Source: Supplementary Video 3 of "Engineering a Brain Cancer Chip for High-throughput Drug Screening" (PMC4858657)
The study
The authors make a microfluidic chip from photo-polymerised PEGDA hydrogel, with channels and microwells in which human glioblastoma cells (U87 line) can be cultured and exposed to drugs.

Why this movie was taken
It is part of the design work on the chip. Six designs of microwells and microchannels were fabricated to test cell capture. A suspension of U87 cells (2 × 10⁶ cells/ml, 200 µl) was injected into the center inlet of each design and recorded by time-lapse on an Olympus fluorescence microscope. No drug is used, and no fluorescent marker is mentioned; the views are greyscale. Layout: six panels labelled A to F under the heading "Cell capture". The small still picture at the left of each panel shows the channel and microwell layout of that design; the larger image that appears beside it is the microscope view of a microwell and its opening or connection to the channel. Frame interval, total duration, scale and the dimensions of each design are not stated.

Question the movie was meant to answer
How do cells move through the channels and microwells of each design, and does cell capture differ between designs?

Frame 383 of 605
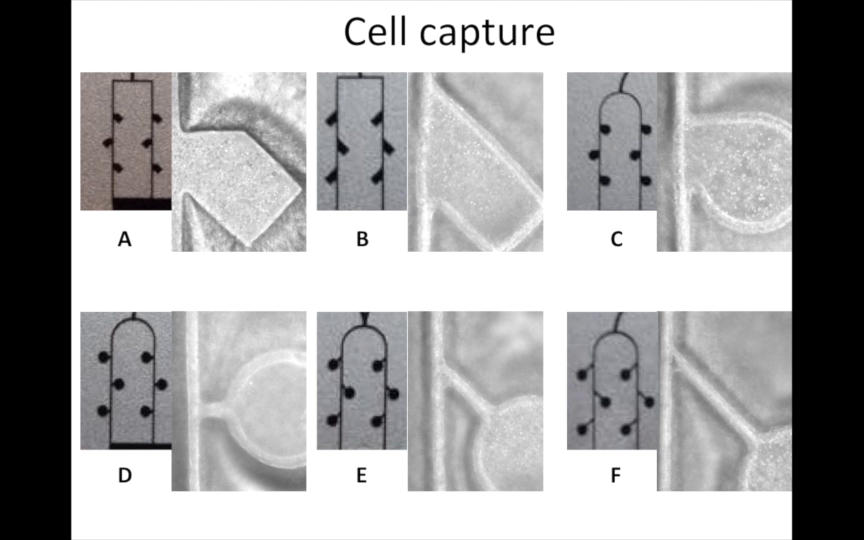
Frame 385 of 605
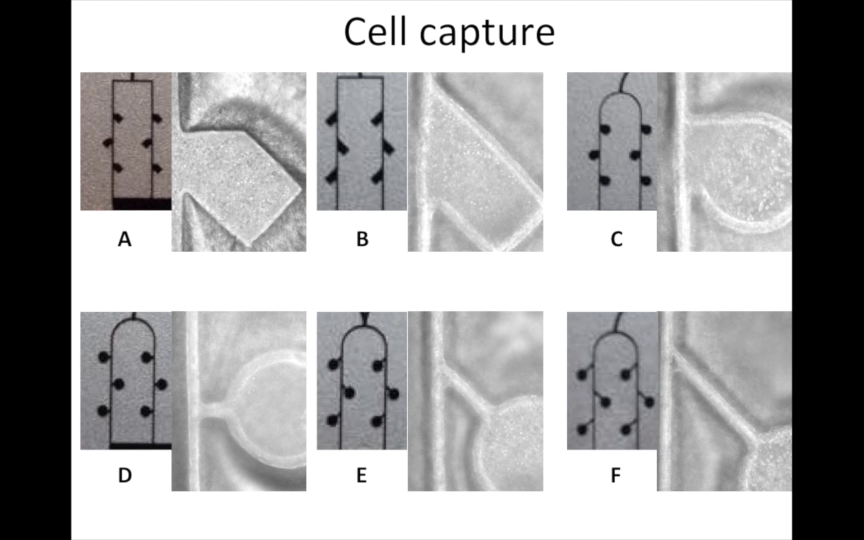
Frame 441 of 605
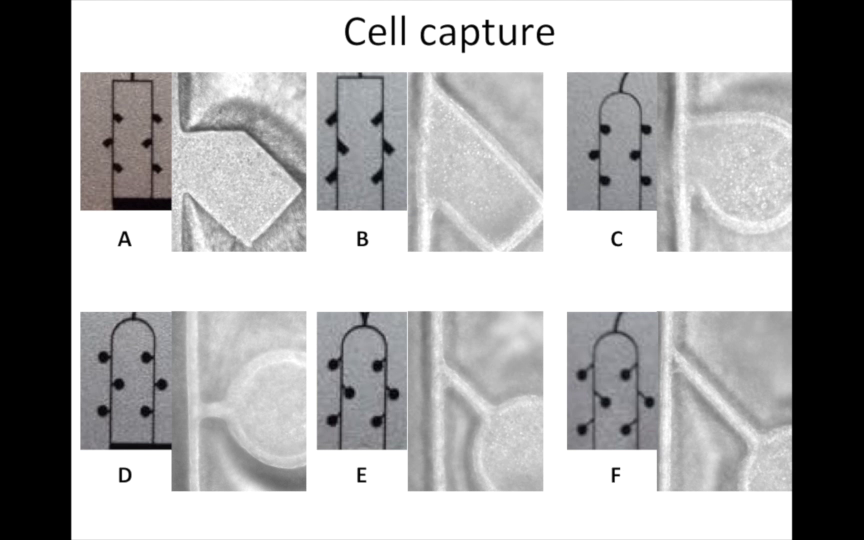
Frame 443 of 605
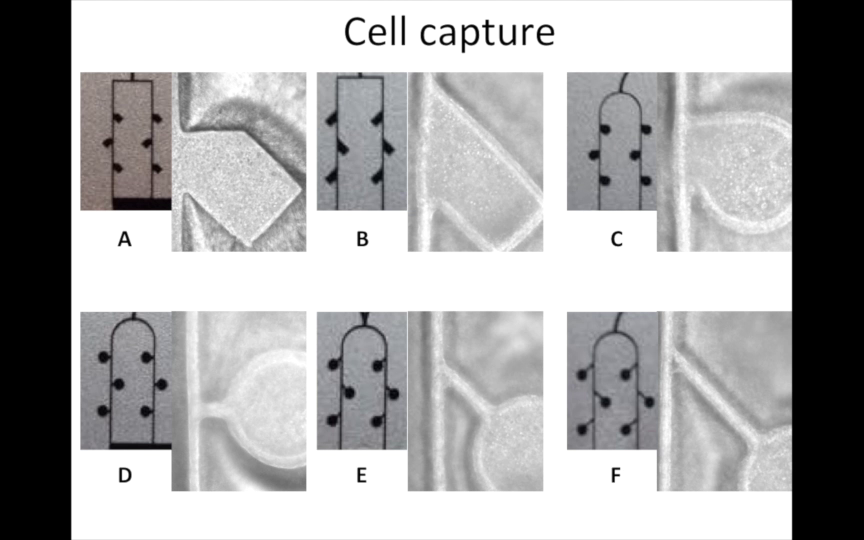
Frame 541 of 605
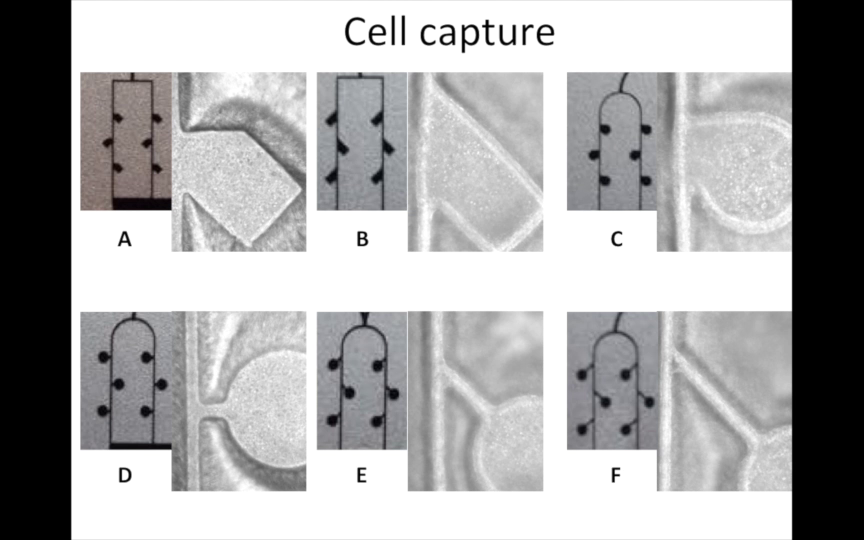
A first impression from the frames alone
Narrow neck delivers a jet-like stream that appears to turn and mix the well. Frames: with walls and neck fixed, notes record a granular stream spreading from the neck near frame 415, then the brightest group shifting from the upper far side to the middle and lower far side before dispersing. Established: a dead-end well filled with incompressible fluid should have little net through-flow, so a sustained stream through one narrow neck is not expected unless there is return flow, compliance, a second outlet, trapped gas being displaced, or a density-driven current. Inference: the dense suspension may have entered as a gravity current, or pressure pulses pumped a compliant gel well. What drives net entry into a single-neck well is unexplained by the background.

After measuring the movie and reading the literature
Cells stream into a one-necked well, perhaps turning
In one well of a gel chip, tumour cells spread from a narrow neck through a well with one visible opening and show weak signs of turning back along the lower side, but what drives them in was not measured.

The tests that would name a cause (inlet pressure, frame times, fluid densities, flow at several heights) cannot be run from this movie. What follows concerns one well, one loading, 17 distinct pictures between 411 and 455.

Well D has one visible opening, a short neck to the main channel. Cell entry is real. With the static picture subtracted, single cells appear at the neck from about frame 391 and a dense front follows at 411-415. Cell texture covers 4% of the visible well at 385, 67% at 415 and 91% at 429, against 1-4% in cell-light frames, and the rise holds at four thresholds. The upper side fills first, the lower far side last. Gel and wall stay within 0.1 px up to 455, so focus and drift do not explain it. Later frames refocus and were dropped.

Turning has weak support. Between consecutive pictures the upper and middle well move right relative to the lower band in 12 of 13 pairs; reversing time flips the sign in 12 of 13, and distant frames give 18 of 34. Against it, resampling gives P=0.09, few windows match well, the bands were chosen after looking, and before frame 433 rotation is mostly in the other sense. A spreading front could explain the early shift of bright specks. A sharp jet and dispersal are not seen.

The question behind the finding is fair: a rigid one-neck well fills only by exchange, and sideways gel swelling is limited to about 0.3% of area. The chip was washed in PBS and cells came in serum medium, so heavier fluid could enter low while lighter fluid leaves. I put this at about 35%, untested. Injection momentum, which the laboratory itself names, would give similar turning. A hidden gap under the gel is possible, since their later chips had gaps at similar exposures, but the dye figure here shows flow confined to channels.

Published cell counts exceed one filling 4-7 times at low seeding, but only about 1.3 times at the concentration used here, which weakens any claim of repeated refilling.

The source paper reports capture; the course of filling and its driver are absent from what I read. The nearest paper, PMC8983150, already describes dead-end wells seeded by momentum. What is left as new is modest: filling order and possible turning in a single well. Beads at several heights, density-matched medium and recorded frame times would settle it.

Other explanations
1. Injection momentum or channel-driven eddy, ~27%. FOR: the laboratory's later paper says the wells 'rely on the initial momentum'; rightward flow above and leftward below fits recirculation. AGAINST: no jet core resolved in the neck; no speed known; momentum alone gives no net inflow.
2. Hidden second outlet between gel and glass, ~20%. FOR: later chip had gaps of 57-162 um at 30-24 s UV, ~0 at 32 s; this chip used 29.5 s. AGAINST: Fig. 2a marks 29.5 s as correct for 600 um and dye in Fig. 2d,e stays in channels; no leakage reported; gel ring beside D has 0% cell-like texture through 435. Against that last point: the ring shows 14% at 447 and 13% at 453, after the exposure step, so later frames cannot exclude cells there.
3. Gel compliance or pressure pulses, ~8%. AGAINST: <=0.07 of 53 px wall change, ~0.3% of area. Vertical bowing and repeated small pulses untested.
4. Displaced trapped gas, ~4%: no bubble seen.
5. Diffusiophoresis, ~3%: known for colloids, untested here.
6. Apparent turning is only a filling front plus chance matches, ~50% as an account of the turning alone: P=0.09 and the early counter-clockwise majority support it; 12 of 13 with sign reversal opposes it.
7. Focus, drift or splice making the entry: excluded for 391-455.

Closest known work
Nearest: PMC8983150 (opened at passages), same laboratory. Same: calls the original chip's wells dead-end and says they rely on initial momentum for seeding, most cells being lost to the outlet. Left as new: the frame-by-frame filling order and the weak turning, in 1 well.
PMC6194126 (opened at passages): 2018 chip, necks narrowed to 50 um for capture; no entry mechanism in the passages read.
PMC9686125 (opened at passages): particles trapped in the mouth recirculation of dead-end grooves under a salt gradient; small colloids, steady gradient, open grooves.
PMC9933534 (search result only): diffusiophoresis and diffusio-osmosis in a dead-end channel.

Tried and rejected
My first version said turning was unsupported; a finer test with static background removed changed this to weak support. First block matching was dominated by static texture, giving near-zero vectors. E as a front control: metric jumps 0 to 1 at a focus change. Videos 1 and 2: two-port wells. Specks at 225, 305, 327 are one recurring pattern (correlation 0.99) and were not counted as arriving cells. Searches for density-driven loading of dead-end cell wells gave no direct match.

